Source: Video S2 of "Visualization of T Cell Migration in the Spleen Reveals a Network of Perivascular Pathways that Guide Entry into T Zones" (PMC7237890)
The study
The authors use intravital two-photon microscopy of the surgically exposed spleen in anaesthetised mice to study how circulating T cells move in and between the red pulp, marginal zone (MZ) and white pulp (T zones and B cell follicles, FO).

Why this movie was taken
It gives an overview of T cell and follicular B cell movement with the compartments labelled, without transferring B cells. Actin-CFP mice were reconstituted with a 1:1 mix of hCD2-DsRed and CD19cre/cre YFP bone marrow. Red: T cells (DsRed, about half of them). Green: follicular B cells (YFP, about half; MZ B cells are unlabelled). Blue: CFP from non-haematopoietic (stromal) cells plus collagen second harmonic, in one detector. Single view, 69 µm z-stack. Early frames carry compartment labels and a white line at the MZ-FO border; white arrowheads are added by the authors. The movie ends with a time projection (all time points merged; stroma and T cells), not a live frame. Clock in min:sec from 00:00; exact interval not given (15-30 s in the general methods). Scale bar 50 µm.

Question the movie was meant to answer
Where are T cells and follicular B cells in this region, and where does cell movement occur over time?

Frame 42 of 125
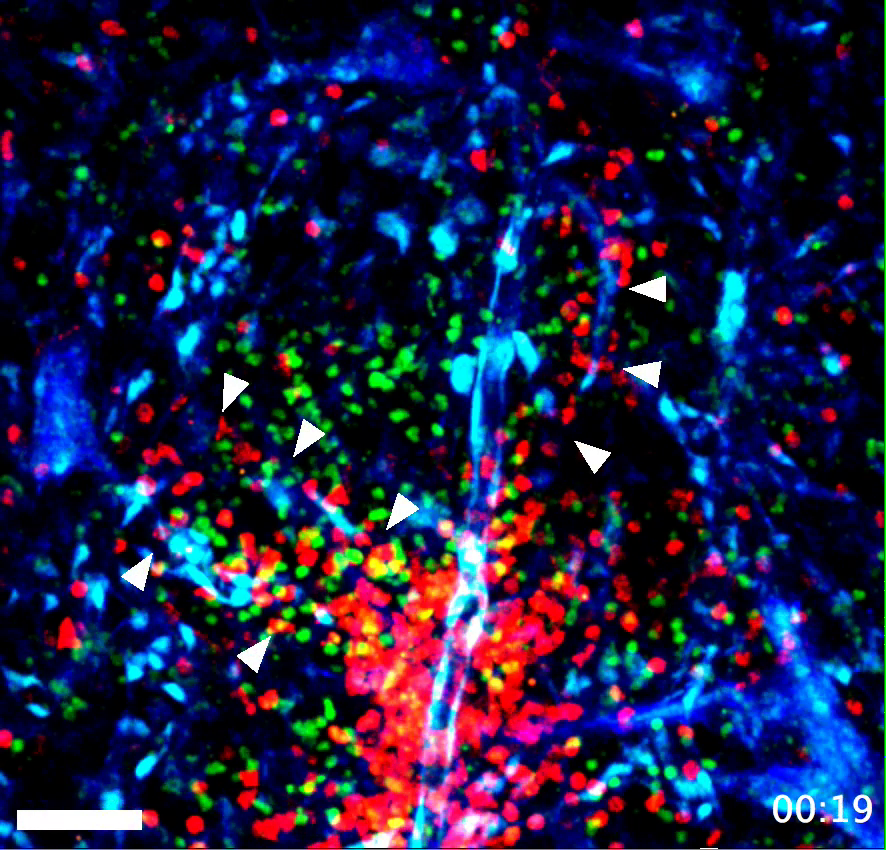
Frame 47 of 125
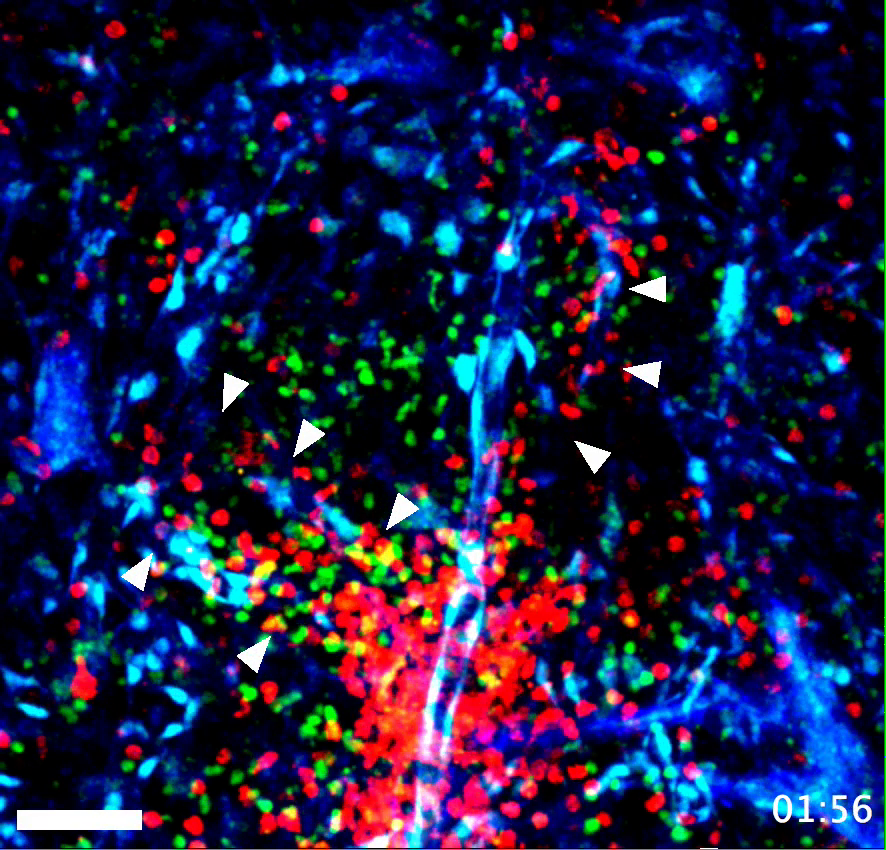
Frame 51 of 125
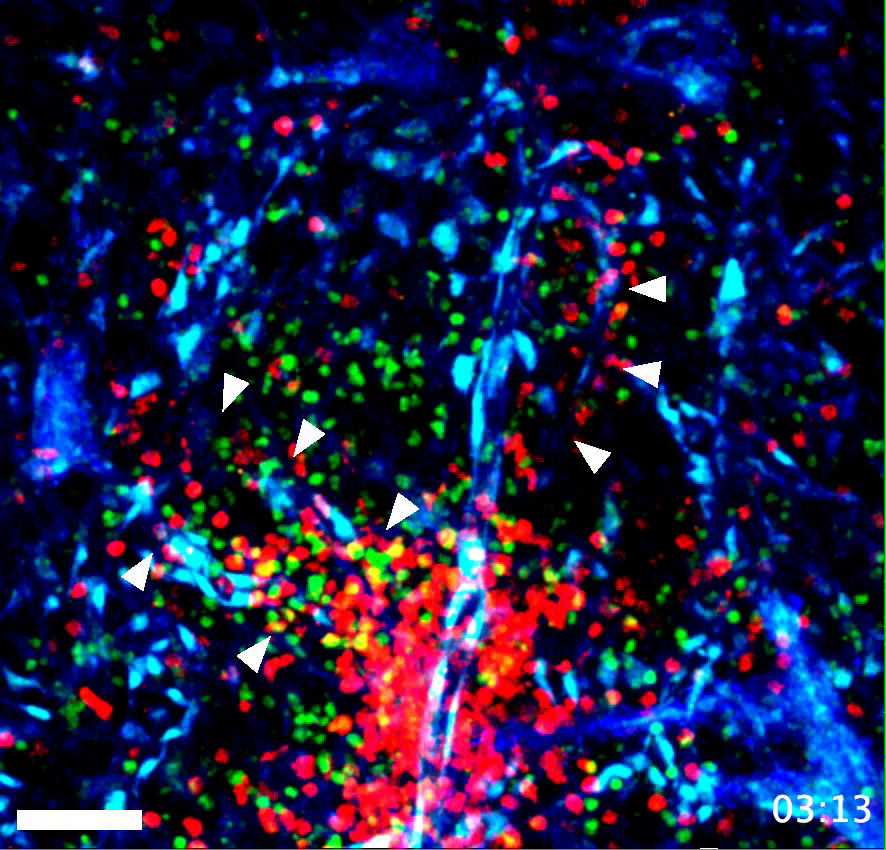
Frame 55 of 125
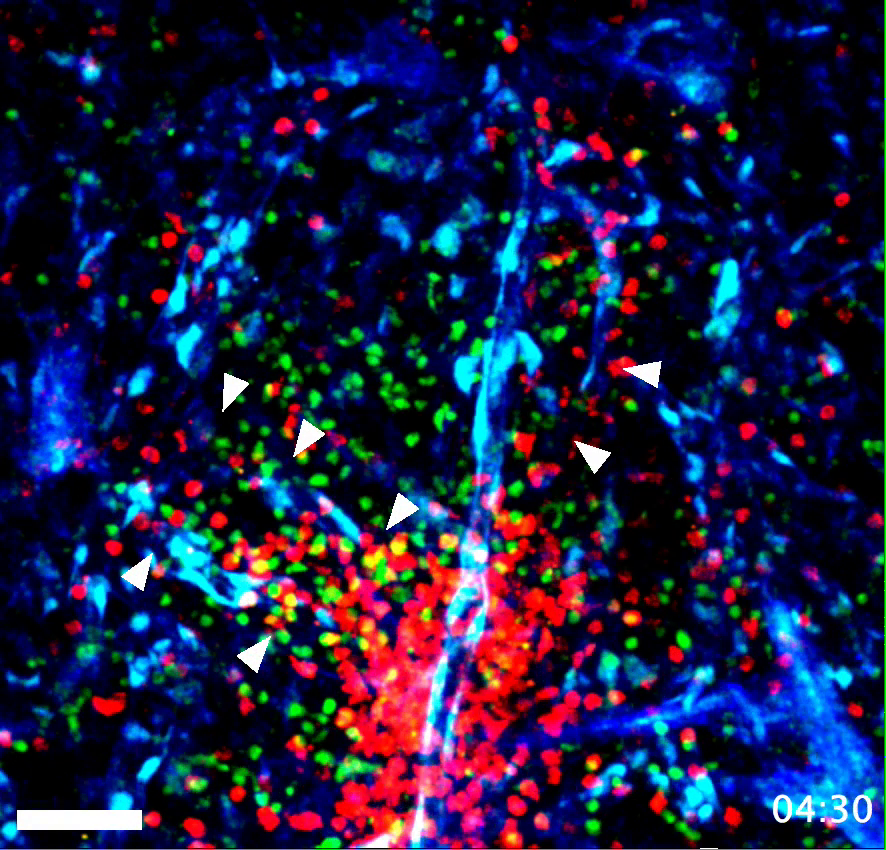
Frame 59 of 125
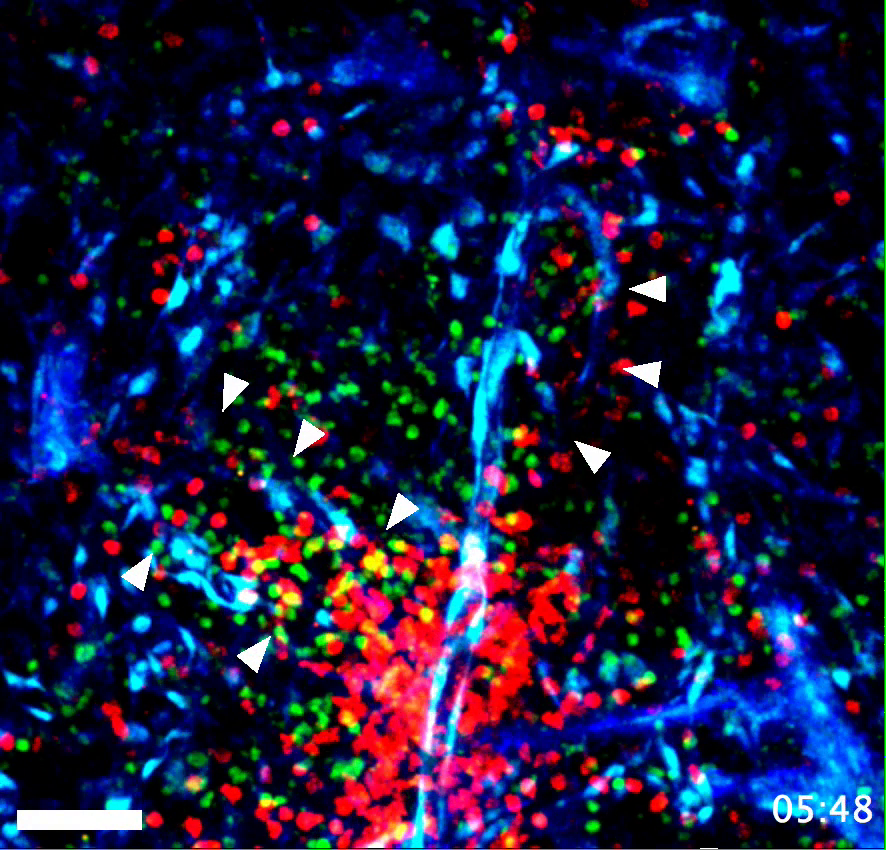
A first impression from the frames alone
T cells use a hook-shaped, probably perivascular corridor linking the outer tissue to the T zone. In the live frames individual T cells crawl on the bend, and several follow the same line one after another. The time projection shows a nearly continuous T cell trace from outside the MZ-FO border, around the bend and down beside the strand to the T zone, while the follicle core stays almost free of T cells. The marginal zone was long treated as an open area that cells cross. A fixed vessel-associated track that bypasses the follicle would mean T cell exchange happens at a few anatomical gates. That the strand is a vessel branch is inferred from its hook-like continuity with the arteriole.

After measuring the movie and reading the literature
T cells gather along known spleen entry tracks
In this one field of mouse spleen, T cells form a broad band around a hook-shaped strand between the outer tissue and the T cell zone and largely miss the follicle core, which is the kind of T cell track that the source paper discovered, marked in this movie and named, although the movie itself does not show cells hugging the strand or completing the journey.

The reader proposed that T cells reach the splenic T zone along a hook-shaped, probably perivascular corridor that skirts the follicle. Three tests that this needs cannot be run here: the movie has no endothelial or blood label, no depth information, and no marked cells followed from outside to the T zone. Two that can be run came out against the detailed wording.

First, the cells do not hug the strand. Within 4 µm of it T cells are no denser than around 66 of 104 slightly displaced copies; within 8 µm 7 of 104 do as well. The band lies on both sides and reaches about 24 µm outward. Second, no procession was found. Of 75 track fragments at the hook 9 go toward the T zone, 13 away and 53 neither, and 0 of 1504 fragments span the hook. Fragments are short (median 8 frames), and in the paper's own directional movie the same method finds only a modest bias, so slow or partial flow remains possible. Twelve added cells moving one way were detected.

What does hold is the broad corridor. T cells are about three times as dense around the hook as around copies placed across the upper field (1 of 400 as high), and over twenty times as dense as in the follicle core. In 19 of 20 segments most of the area is visited. Hook cells move about twice as fast as cells in the outer tissue. Bleed-through and drift do not explain this.

This is the source paper's central finding. It describes this movie as showing T cells on track-like structures between the MZ and T zone, says that the arrows mark them, and prints the field as Fig 1D,E. In other movies and figures it shows dextran, flowing red cells and CD31 inside such tracks and a stromal coat, and names them perivascular T-tracks. A sleeve of cells around a vessel would also look broad in projection, so the wall test does not exclude that. The paper also shows tracks passing above follicles, so the bypass may partly be depth, and a vessel without a track.

The reader's idea of "exchange" at gates goes too far: the paper reports entry and no collective egress along tracks. No other paper opened reports the same track. The corridor is about 85% likely to be a PT-track; that the blue strand is its vessel, about 65%. It is a correct rediscovery, overstated in detail, with nothing new beyond one weak null result in one field.

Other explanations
1. T cells use a gap or bridging channel between follicles, and the blue strand is incidental or only one part of its stroma. For: broad band, displaced outward, no enrichment within 4 µm. Against: every track that the paper identified showed blood flow, and the band goes round the bend. About 35% for the strand being incidental.
2. Depth overlap: cells above or below the strand and follicle in the 69 µm projection. For: the paper shows tracks passing above follicles. Cannot be tested without z; about 20% as the main cause of the apparent bypass.
3. Parked cells fill in the time projection. For: long local streaks, and only 15 of 75 tracks move >10 µm net. Against: hook cells are about twice as fast as outer cells. A contribution, not the cause.
4. Bleed-through or drift. Against: checks. Under 3%.

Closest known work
PMC7237890 (opened; the source): same movie, same structure, same explanation. Its one-way movement was measured in other movies and is not detectable in this hook. Nothing is left as new except that null result. PMC13721799 (passages opened): collagen/stroma guides T cells inside the white pulp by 3-photon imaging; the passages read do not report an entry track from red pulp. Bajenoff 2008 (not opened; cited): reticular cells guide T-cell entry at bridging channels in sections. PMC9715433 (abstract only): perivascular channel in lymph node, a different organ. PMC6465367 (abstract only): origin of white-pulp reticular cells.

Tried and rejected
Bleed-through, drift and repeated frames do not explain the band. Close following of the strand: tested against local copies, not supported. Directed transport: tested with three linking distances, kymograph and synthetic cells, not found. Positive control on Video S4: endogenous cells biased toward the T zone on 3 of 3 tracks but modestly; transferred cells toward on 1 of 3 (26 v 16), reversed on the other two with few cells (0 v 3, 7 v 9). The tracker is therefore too weak to contradict the paper. A check returned no output and was rerun in a faster form as a check.

